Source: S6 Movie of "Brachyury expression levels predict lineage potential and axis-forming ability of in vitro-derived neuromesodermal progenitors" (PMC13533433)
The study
The authors made a mouse embryonic stem cell line (STR-KI) that reports on two genes, Sox2 (mCherry) and Tbxt/Brachyury (GFP), and use it to study neuromesodermal progenitors in culture and in gastruloids, which are stem cell aggregates used as a model of body-axis elongation.

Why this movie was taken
It is one example from a live-imaging experiment comparing gastruloids in solvent (DMSO), a WNT inhibitor (IWP-2) or a NOTCH signalling inhibitor. This one received the NOTCH inhibitor LY411575 (150 nM). Aggregates of about 330 cells were given a pulse of the WNT activator CHIR99021 from 48 to 72 h, then at 96 h after aggregation were embedded in 10% Matrigel with the drug and imaged every hour for 24 h (20× objective). The movie has 24 frames and a single panel. It shows transmitted light only, so no reporter is visible. No clock or scale bar is printed; the original pixel size was 0.89 µm, but the movie may have been resized.

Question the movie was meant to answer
How do the shape and long-axis length of a gastruloid change over about a day in the NOTCH inhibitor?

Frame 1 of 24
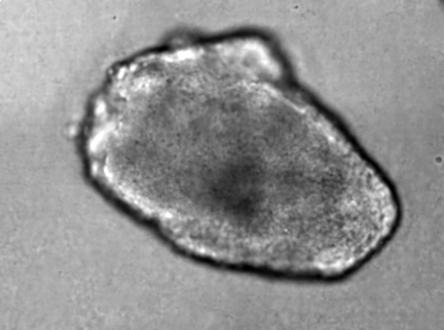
This gastruloid has already broken symmetry and begun to form a body axis: at 96 h it is an ovoid about one and a half times as long as it is wide, no longer a sphere. It grew from roughly 330 mouse embryonic stem cells, and the earlier CHIR pulse activated β-catenin signalling throughout the aggregate. In other gastruloid work, Tbxt becomes confined to one pole, which then leads elongation [PMC5702072]. That posterior pole, which includes neuromesodermal progenitors co-expressing Sox2 and Tbxt, supports elongation as its descendants enter neural and mesodermal tissue, helped by proliferation and cell rearrangement.

LY411575 blocks γ-secretase, so activated NOTCH receptors cannot release their intracellular domain to the nucleus. The test is whether the axis can still lengthen without that signal between neighbouring cells.

The two ends already differ. One is smooth, compact and continuous, while the other has an irregular margin with rounded, refractile cells or gaps and a bulge on its flank. Shape alone cannot assign polarity, but the companion reporter recording of this gastruloid shows the strongest Tbxt and Sox2 together at the looser end, on the side opposite the bulge. The looser end is therefore probably posterior, and the compact end anterior. The dark core mainly reflects tissue thickness, so it cannot by itself be read as dying cells.

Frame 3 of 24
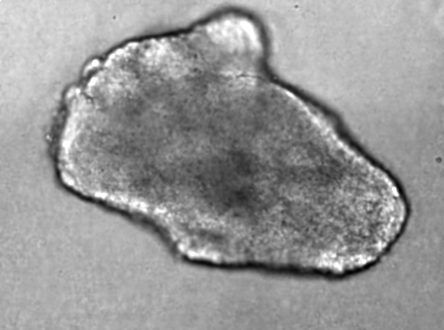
The gastruloid is still elongating under γ-secretase inhibition, gaining roughly a tenth of its length in two hours. Both ends advance against specks that stay fixed in the gel, but the looser end moves at least three times as far. This fits its identity as the Tbxt-rich, posterior pole, although growth or rearrangement anywhere along the body can push either end outward.

The half nearer the compact end narrows slightly as the axis lengthens, and a waist deepens on the flank opposite the bulge. Lengthening with narrowing suggests that cells are rearranging, perhaps by convergent extension, as well as dividing; in another gastruloid study the long axis grew while the short axis shrank over five hours, with cell movements of this kind [PMC10866519]. One focal plane cannot rule out a change in thickness or a slight roll here.

The bulge rises steadily into a pale dome with a pinched base, so this tissue is growing out sideways. It is probably a thin pocket of cells, possibly around fluid. The looser end gains a more continuous margin, with small clefts and rounded cells remaining, although sharper focus may contribute.

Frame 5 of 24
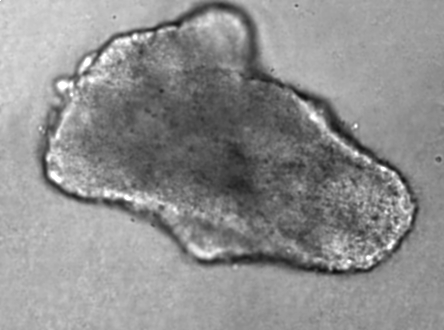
The gastruloid keeps lengthening without NOTCH cleavage, now by roughly 6% in two hours, a little slower than before. The extension is probably not confined to a growing tip. The dome and the looser end shift one way, while the shoulder on the opposite flank moves with the compact end the other way, so the tissue between them is being stretched or sheared. Cells sliding past one another through the midbody would do this, although a slight roll could add to it.

The flank beyond the shoulder draws inward, setting off the compact end as a blunt, rounded lobe. It looks tail-like, but in the companion reporter recording Tbxt and Sox2 are still strongest at the opposite, looser end, so this lobe is more likely the anterior part of the body.

At the looser end, rounded cells that sat in the margin now protrude from it, probably being sorted out or shed; whether they are dying cannot be seen. The dome persists, but its interior looks less clear, so more cells may lie inside it, or focus has changed.

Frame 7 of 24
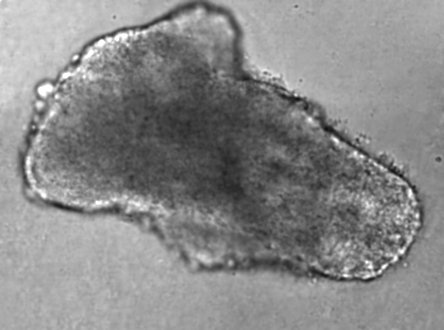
The gastruloid keeps elongating at a similar pace, gaining another 6–8% in two hours, so blocking NOTCH cleavage has not stopped the axis extending so far. The looser, probably posterior end supplies most of the gain, pushing steadily into the gel and carrying the dome with it, while the compact end advances only slightly. The midbody and compact lobe do not clearly narrow, so proliferation or a change in thickness may now contribute alongside rearrangement. Thickening is supported by the looser half, which now passes clearly less light while the compact lobe hardly changes.

The shoulder now bulges outward instead of travelling with the compact end, which weakens my earlier idea of shear across the midbody.

Cells at the looser end now form a smoother, rim-like edge, so the early difference in surface texture between the two ends did not mark a lasting difference between the tissues. The rounded cells there stay attached and ride along with the margin, so they have not been shed.

Fine granules and short projections accumulate along the flank between the dome and the compact end, and the shoulder turns ragged. These could be cell protrusions into the Matrigel, blebs or shed fragments; transmitted light cannot tell which.

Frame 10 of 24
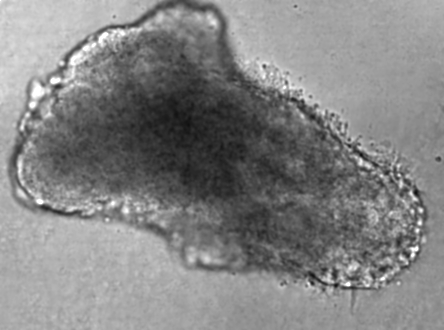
Axis elongation is slowing: the gastruloid gains only about 3% in three hours, mostly early on, and length barely changes in the last hour. The looser, probably posterior end again supplies most of the gain, while the compact lobe broadens slightly, so its growth now adds girth as well as length. A pause this short cannot be pinned on NOTCH inhibition. Gel resistance alone is a less likely cause, because the one DMSO gastruloid shown from this experiment is still pushing its tail out at this time.

The tissue between the dome and the midbody darkens strongly, as if cells are piling up into a thicker mass there instead of extending the axis; denser or dying tissue would also block light.

At the looser end, a thin surface layer seems to lift from the core, leaving pale pockets spanned by fine strands. The attached rounded cell becomes angular, as if pulled by its neighbours. Cells may be forming a separate outer sheet over fluid, or loosening from the core.

The flank fringe lengthens into mostly outward-pointing bristles and spreads around the compact end, where a longer spike appears. This order favours cell protrusions, or gel fibres pulled by cells, over shed debris alone. The compact margin also turns beaded, perhaps as surface cells round up, though focus may contribute.

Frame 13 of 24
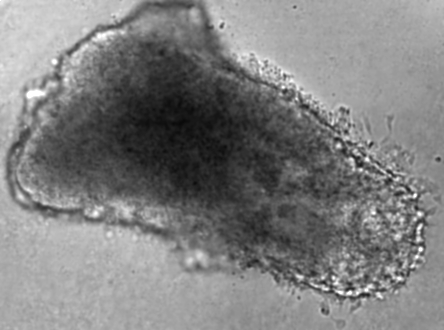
Elongation has nearly stalled: the gastruloid gains at most about 1% in three hours, so the slowdown is no longer a single-hour pause. The looser end barely advances, and the compact lobe pushes slightly into the gel along its lower edge, a small gain that is now at this end rather than the other. The DMSO gastruloid from the same experiment still extends its tail at this stage, so gel confinement or a fixed end point is a weaker explanation than before; with one gastruloid per condition, an effect of NOTCH inhibition remains a guess.

The dome loses its pinched base and becomes broad-based and angular, leaning toward the looser end. Its tip now passes out of the field, so it may still be rising and cannot yet be said to be drawn back into the body. Beneath it the core keeps darkening, consistent with tissue thickening there.

The opposite shoulder blurs, so it has probably left the focal plane. Around the looser end, a thin outer sheet stays separated from a smoother core, supporting a distinct surface layer.

Around the compact end, the bristles grow into longer, branched or bulb-tipped extensions, with a few bodies apparently separate from the surface. Steady outgrowth further favours cell protrusions, possibly cells starting to enter the Matrigel, though shed fragments remain possible.

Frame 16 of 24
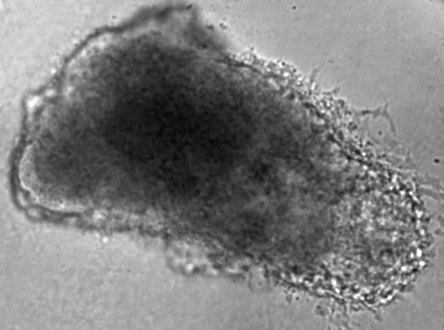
The gastruloid hardly lengthens in these three hours, by no more than about 1%, so the plateau holds under NOTCH inhibition. The little gain comes from the compact lobe, which pushes outward along its lower edge while the looser end stays put. The dome is back within view as a low, angular ridge, so its tissue has begun to subside into the body contour.

Activity has moved to the surface of the compact half. Its flank fringe thickens into a granular layer, and long, branched processes now reach into the gel. Their branching and continued growth make live protrusive cells more likely than debris, probably mesenchymal cells starting to invade the Matrigel. The lobe's margin also looks less compact, as if surface cells are loosening. A similar fringe lies on the body away from the Tbxt-rich pole in the DMSO and IWP-2 gastruloids shown from this experiment, so it is not peculiar to NOTCH inhibition.

The looser end stays free of such processes. Its outer sheet remains stretched over a smooth-edged core, with pale gaps now clearer beneath the dome, so the two ends differ in surface organisation.

The opposite shoulder returns as a ragged ledge of rounded cells, so its earlier fading was a loss of focus rather than retraction.

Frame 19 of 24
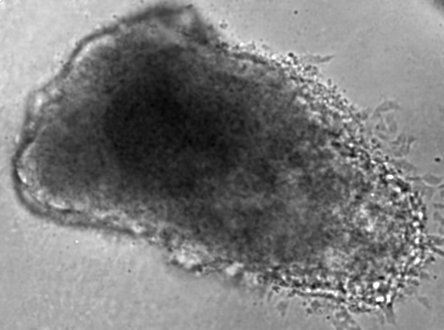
The gastruloid has stopped lengthening: both ends hold their position or draw back by about 1%, too little to call real shortening. Under continued NOTCH inhibition, the plateau has now lasted many hours, while cells at the surface remain active.

Around the compact half, the forked process on the upper flank gives way to broader, curved outlines lying in the gel, and a new spindle-shaped projection extends farther along that flank. These look like spread cells with thin leading edges, strengthening the case for mesenchymal-like migration into the Matrigel, though few can be shown to have fully detached. The lobe's rounded underside straightens and meets its tip at a corner where a thick process anchors. Protrusive cells may be pulling on the gel and reshaping the lobe, but altered focus could contribute.

At the looser end, the pale space between outer sheet and core narrows, as if fluid is leaving or the sheet is settling back. The ragged ledge on the lower flank also flattens into the body contour.

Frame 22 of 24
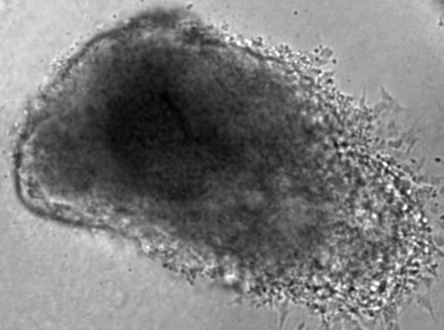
The gastruloid's length stays on its plateau, while its surface keeps loosening. The compact lobe's tip creeps outward by about 1–2%, partly offset by a slight retreat at the looser end. The lobe's beaded edge breaks up into a broad granular layer, probably because surface cells are rounding up and separating, so the small gain at the tip may be cell spreading rather than axis extension.

More pointed and triangular processes reach into the gel around this half, supporting cell protrusion and probable mesenchymal-like invasion. They are dynamic: the spindle-shaped projection on the upper flank gives way to rounded bodies, through retraction, rounding up or fragmentation. The lobe's corner rounds out again, so the pull I inferred there was short-lived or partly a focus effect.

Toward the looser end, the dome flattens further and the pale space beneath it closes, though a gap remains at the tip. Fine granules now dot the outer sheet, perhaps blebs or shed fragments, so surface disruption is no longer limited to the compact half.

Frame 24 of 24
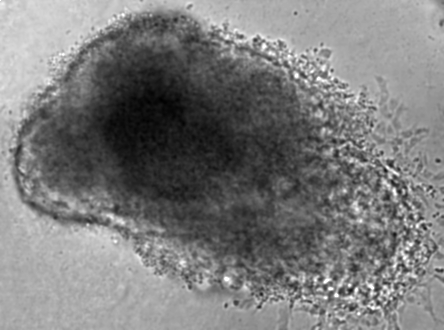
The gastruloid ends the day on its length plateau, with neither end clearly advancing, while its surface cells keep remodelling. By my estimates, the axis gained about 30% in length, nearly all in the first nine hours. Elongation could therefore proceed for hours under γ-secretase inhibition. The one DMSO gastruloid shown from this experiment ends differently, with a tail whose tip is still advancing, so the early plateau may reflect NOTCH loss, but a single pair cannot establish that.

Around the compact half, the pointed, triangular processes on the upper flank give way within two hours to a finer, branched network reaching into the gel. Such rapid reshaping suggests live, probably mesenchymal-like cells, while small bodies newly separate on the lower flank could be detached cells or fragments.

At the looser end, the outer sheet draws inward along the lower flank, deepening the notch before the ragged ledge, perhaps as it settles onto the core. Granules multiply along its upper side, so blebbing or shedding is probably spreading, though changing focus may exaggerate this.

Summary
This gastruloid turns an existing asymmetry into a longer axis, then changes mainly at its surface and in its thickness. An early CHIR pulse activated β-catenin signalling. In other gastruloids this supports a posterior pole of Sox2/Tbxt progenitors, whose descendants feed neural and mesodermal tissue. LY411575 blocks γ-secretase, and so NOTCH cleavage.

From 0 to 9 h of imaging (96–105 h), the ovoid lengthens by about 30%, mostly at the looser end. The companion reporter recording of the same gastruloid shows the strongest Tbxt, at first with Sox2, at this end, so it is probably posterior and the compact lobe anterior. Early narrowing suggests cell rearrangement; growth probably contributes. A flank dome rises from the start, leaves the field at about 11–12 h, then subsides from about 13 h. Length plateaus from about 9–12 h to 23 h, while the compact half broadens, partly through a loosened granular layer. From about 5–6 h its surface grows a fringe, and later branched processes, into the Matrigel. The looser end keeps a smooth outer sheet until granules appear late, but its half darkens strongly, mainly between about 4 and 12 h.

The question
In the NOTCH inhibitor, this gastruloid lengthens by about 30% in roughly 9 h, then stays nearly constant. Frames 1, 5 and 10 show the extension; frames 13, 19 and 24 show the plateau. Its shape goes from ovoid to elongated with a side dome, then to a broad body with a ragged compact half, so late growth does not make a slender axis.

The movie answers the descriptive question clearly for this one gastruloid, although the loosened edge makes late lengths uncertain by a few per cent. It answers the drug's effect only partly. The DMSO example grows a narrow Tbxt-rich tail, nearly doubles its length and is still advancing at 23 h; the IWP-2 example lengthens by about half, with its Tbxt-rich pole stalling after about 11 h. Reduced elongation under the NOTCH inhibitor is therefore plausible, but one gastruloid per condition, with different starting shapes, cannot prove it; replicates and proof of NOTCH inhibition are needed. In the reporter recording Sox2 fades at both ends while Tbxt persists at the looser one. Loss of a Sox2/Tbxt progenitor pool could explain the plateau, though bleaching may contribute. In human progenitors, another γ-secretase inhibitor lowers TBXT and TBX6 [PMC10911136].

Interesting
1. Protrusions arise mainly around the compact, Tbxt-poorer half (frames 13–24). They could mark mesenchymal, perhaps mesodermal, cells entering the Matrigel from the anterior body. I am fairly confident that cells are protruding, but not of their identity. The DMSO and IWP-2 examples grow similar processes on the body away from the Tbxt-rich pole, so they are not specific to NOTCH inhibition. Test with membrane reporters, TBX6 and E-cadherin staining, and counts across conditions.

2. An outer sheet separates from the core at the looser, Tbxt-rich end, and the gap later narrows (frames 10–22). It could be an epithelial layer over fluid. I am moderately confident of a distinct layer, less so of fluid. Test with confocal sections, E-cadherin and laminin staining, and a dextran tracer.

3. The looser half darkens and its darkest zone settles beneath the dome (mainly frames 5–13, more slowly after), just as elongation slows, while the compact lobe keeps its brightness; granules spread over the surface later. Cells may pile up in this half instead of extending the axis, or die there; I am unsure, because focus and depth affect darkness. Test with a live caspase-3/7 reporter, cleaved caspase-3 staining and light-sheet volumes, against DMSO.

